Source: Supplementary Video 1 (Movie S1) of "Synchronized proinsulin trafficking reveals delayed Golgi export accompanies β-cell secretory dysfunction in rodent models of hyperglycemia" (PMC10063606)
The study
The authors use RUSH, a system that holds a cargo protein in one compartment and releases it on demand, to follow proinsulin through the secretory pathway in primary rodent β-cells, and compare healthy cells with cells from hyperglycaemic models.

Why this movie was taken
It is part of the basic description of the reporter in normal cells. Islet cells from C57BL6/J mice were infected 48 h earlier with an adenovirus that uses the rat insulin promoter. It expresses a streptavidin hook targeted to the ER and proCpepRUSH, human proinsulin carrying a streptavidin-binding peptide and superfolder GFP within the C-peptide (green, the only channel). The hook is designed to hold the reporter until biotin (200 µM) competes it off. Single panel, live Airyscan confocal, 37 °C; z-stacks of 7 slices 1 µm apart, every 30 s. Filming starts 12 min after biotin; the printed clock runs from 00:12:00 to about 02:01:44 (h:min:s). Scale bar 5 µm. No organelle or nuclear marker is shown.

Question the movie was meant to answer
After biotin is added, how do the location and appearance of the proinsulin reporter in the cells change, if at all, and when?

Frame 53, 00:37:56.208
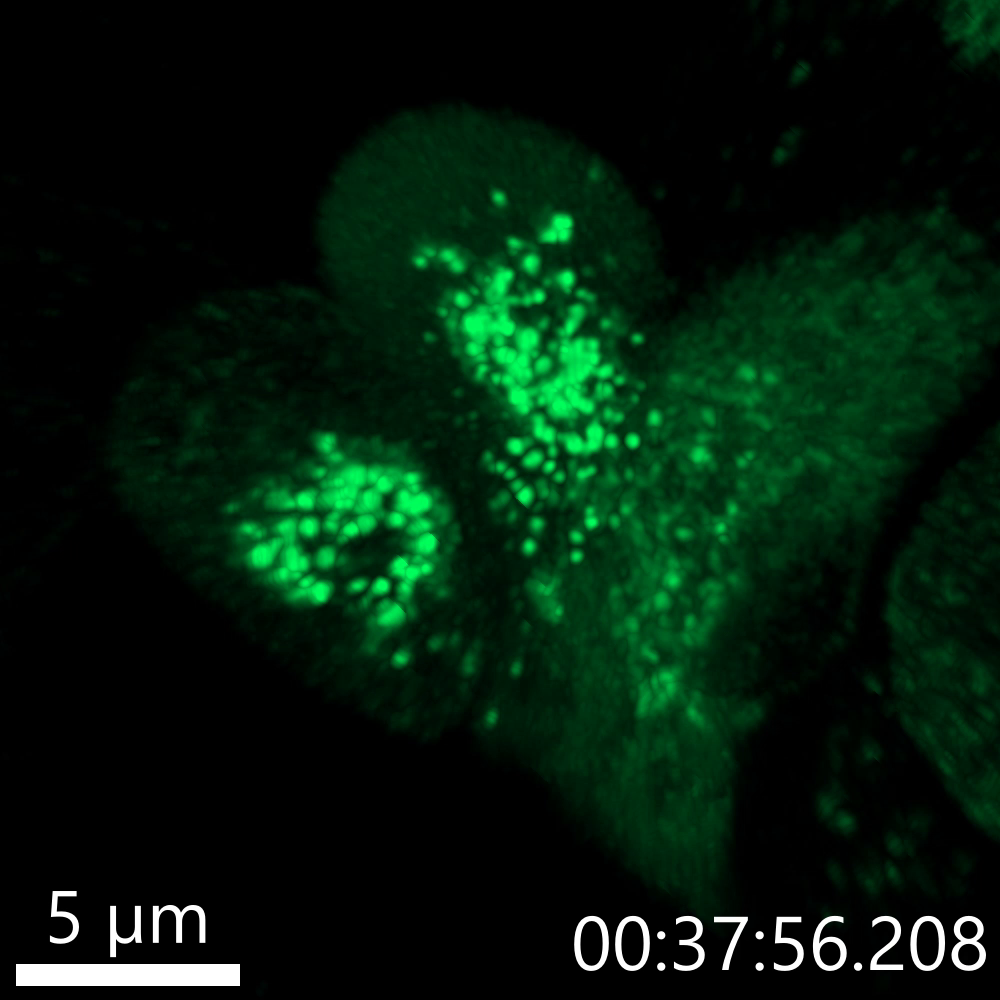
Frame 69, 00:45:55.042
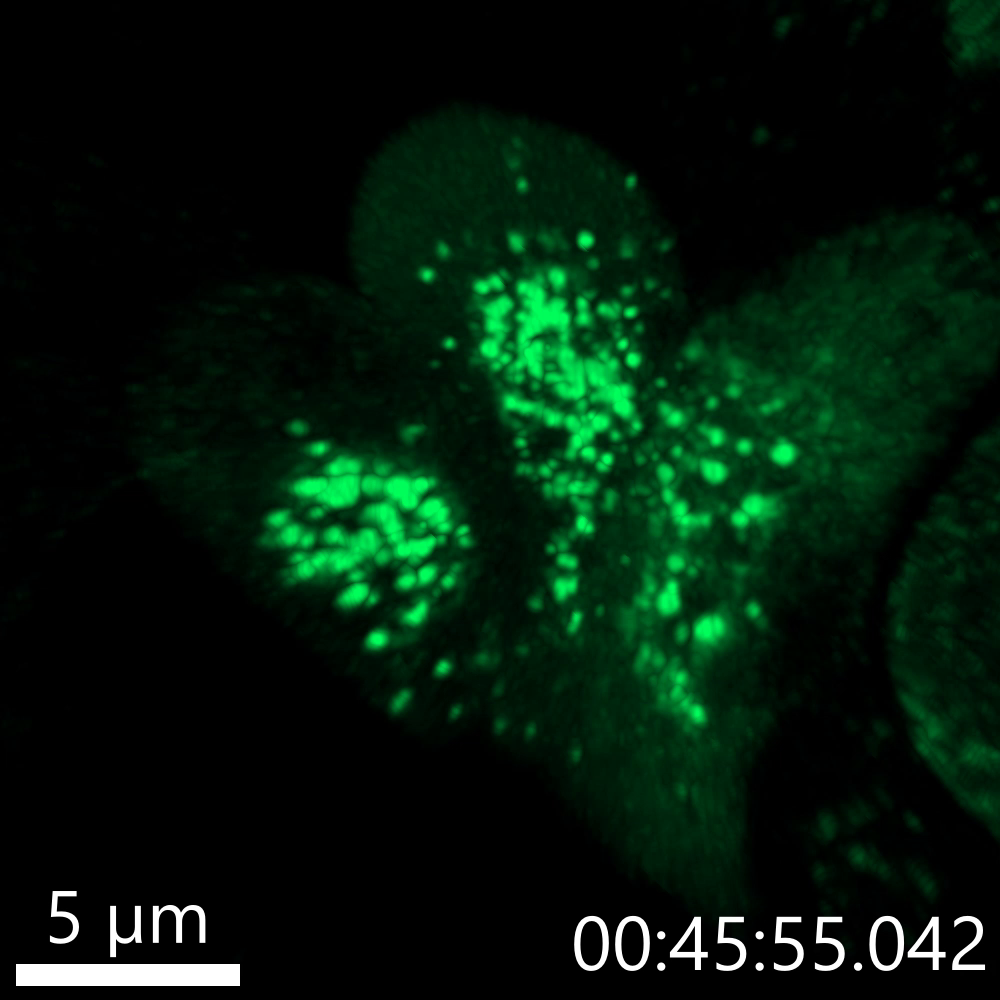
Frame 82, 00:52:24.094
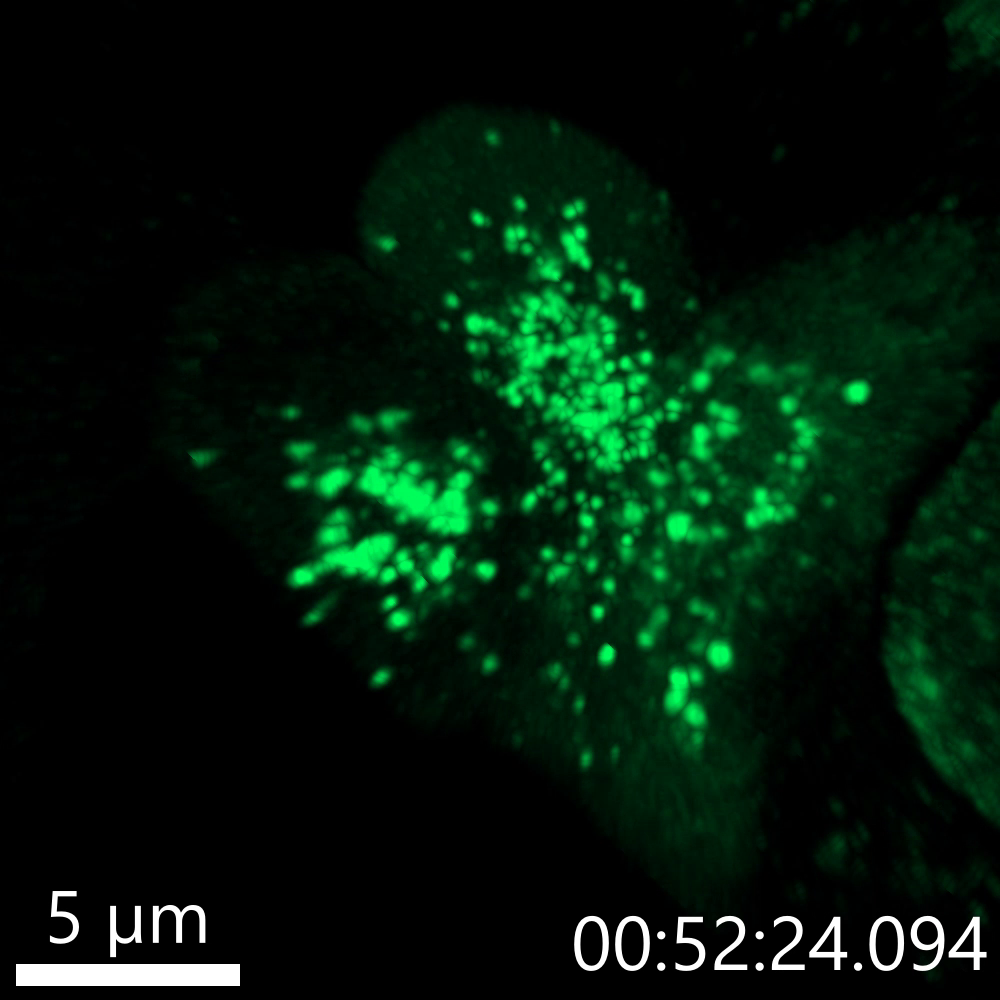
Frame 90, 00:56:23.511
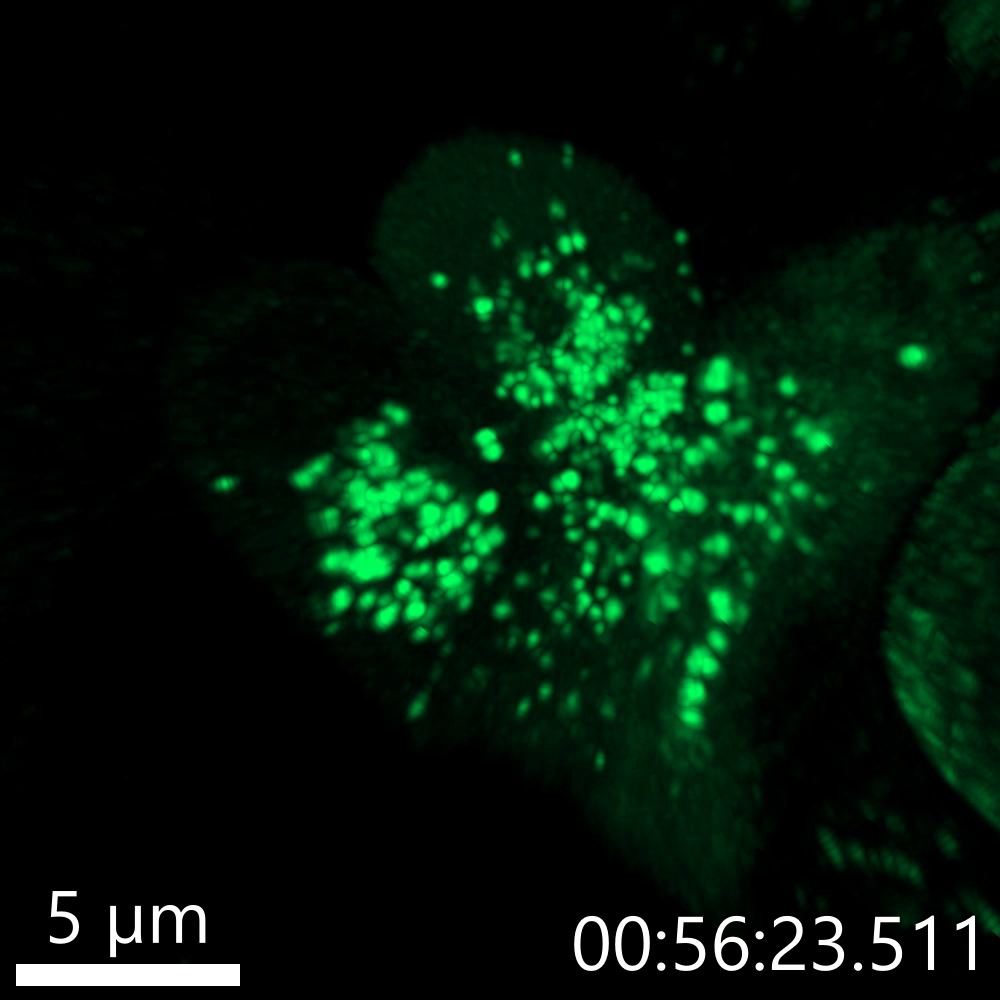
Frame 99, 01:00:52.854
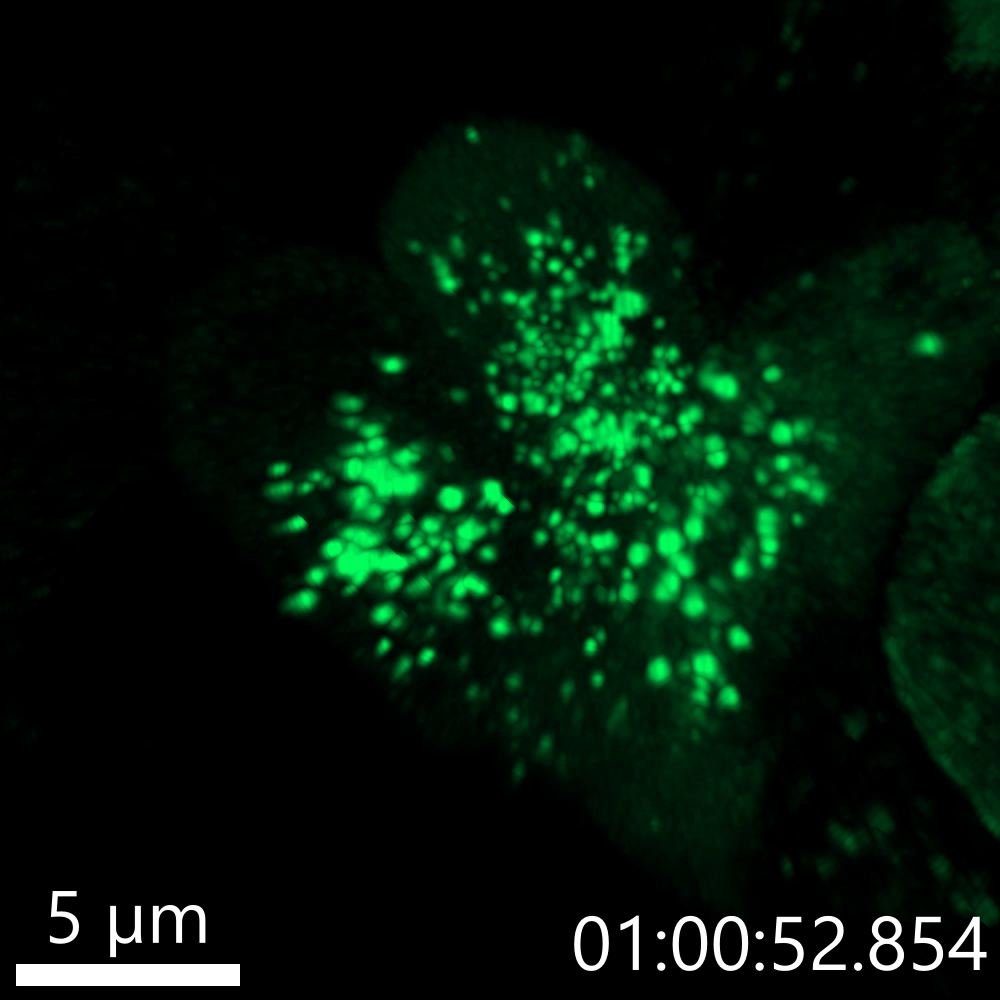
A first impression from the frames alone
The right cell makes carriers from scattered dim puncta, without the compact bright ribbon stage of its neighbours. Frames: from about 34-38 min dim puncta and patches appear at many places in the haze. They link only loosely by 46 min, then become brighter, larger separate bodies by 52-61 min while the haze falls. No bright ring or basket comes first. Inference: this cell may have a dispersed or fragmented Golgi, may package at scattered sites near ER exits, or may load the Golgi so slowly that a ribbon never fills. The growing brightness of separate bodies suggests continued loading or fusion. Some puncta near the junction could belong to the overlapping upper cell.

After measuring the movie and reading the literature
Late beta cell shows no bright Golgi ribbon
In one of three beta cells compared, the proinsulin reporter gathered about 20 minutes later than in its neighbours and formed beads in one Golgi-sized area without a bright ribbon first, which fits late, slow release from the ER better than a scattered Golgi.

What cannot be tested comes first. There is one movie, no Golgi, exit-site or membrane marker, and one late cell among three scored. Cause and compartment are therefore inferred.

The right cell is late. Its object count is 0-3 at 27-30 min, 10 at 31 min and 32 at 37 min, whereas both neighbours show a network by 12-15 min. Haze in its arms reaches half at 41-60 min, against 27-31 min in the neighbours; haze within the Golgi zone falls much less. It never shows a bright compact ribbon.

The puncta are not scattered through the cell. In 10 of 10 frames from 33 to 43 min their spread is 0.54-0.62 of random placement within the cell; the neighbours' early spots give 0.51-0.85. Averaged images show a dim oval mesh in this zone at 34-37 min. That is a visual reading: frame-to-frame persistence was no better than in a haze-only wing.

Shape scores are also weak. Strand-likeness falls from 0.69 to 0.63 between 33 and 45 min, after 0.72 to 0.66 in the neighbours between 14 and 29 min. Plain haze scores 0.70, and at matched contrast ribbon and beads nearly overlap. The right cell is slightly less strand-like than the neighbours' earliest networks, which favours the first reader.

From 39 min the peak count stays near 50 while median contrast more than doubles. Tracking single bodies gave 36 usable tracks; 25 brighten, but only 4 of the 7 earliest do, and 17 reach saturation. Continued loading and fusion cannot be separated.

The best explanation is late, slow ER release into an ordinary Golgi-sized zone, where cargo beads before a bright ribbon can fill. Asynchronous release with a streptavidin-KDEL hook is published, with high expressers later. This cell is not brighter than the upper one, so expression is not shown to be the cause. Beads on strand-like GM130 Golgi appear in the source, and proinsulin puncta in the Golgi are known elsewhere. A clustered but fragmented Golgi remains possible.

All seven main figures and Figure S1 were opened. Figure 1C displays this cell as haze at 16-23 min without comment; nothing shows it at 34-61 min. What remains new is a single-cell hint that beads can form without a bright ribbon. It is ordinary enough to score low.

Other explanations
(1) Ordinary ribbon masked by haze, overlap or depth. For: dim mesh in averages; ribbon and beads barely separable at onset contrast. Against: even after contrast rises (37-42 min) it is beaded. 0.2 as the whole explanation. (2) Dispersed or fragmented Golgi through the cell. For: strands look discontinuous and strand score is slightly low. Against: spread 0.54-0.62 of random, as tight as neighbours. A fragmented but still clustered Golgi is not excluded. 0.06. (3) Packaging at scattered ER exit sites. Same evidence against; clustered exit sites beside the Golgi untested. 0.02. (4) Puncta of the overlapping upper cell. Against: authors' outline gives this area to the right cell; the lower patch arises in place. Some junction dots may be misassigned. 0.01. (5) Golgi drifting into focus. Seven-slice projection and neighbours remain in view; not fully excluded. 0.01.

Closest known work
Nearest: PMC11811055 (opened). RUSH with streptavidin-KDEL varies between cells; 53% peak in Golgi within 20 min; high expressers delayed. Same: hook type, late cell. Differs: HeLa, VSVG, no granules. PMC10063606 (source, opened): diffuse-to-dense change in Golgi; same movie, late cell not described. PMC9526250 (opened): proinsulin in dynamic puncta in INS1 TGN, occasional fusion; no late-loading comparison. PMC11383593 (opened by keyword): proCpepRUSH after metabolic damage, fixed-cell averages in the passages read. PMC5094852 (title and abstract only): immature granule fusion. Left as new: only the single-cell hint that beads can form without a bright ribbon after late arrival.

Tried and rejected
Aspect ratio and large-object fraction did not separate ribbon from beads. Skeleton length and solidity too noisy; an unmasked box gave an inflated difference (0.67-0.68), shrinking to 0.69 after masking. Mesh persistence no better than haze wing. Tracking at 30 s gives mostly fragments, median 2 frames, and gives no clear growth for the earliest bodies. Global drift registration approximate; first attempt crashed. Searches found no direct match for beta-cell asynchrony or dispersed Golgi.

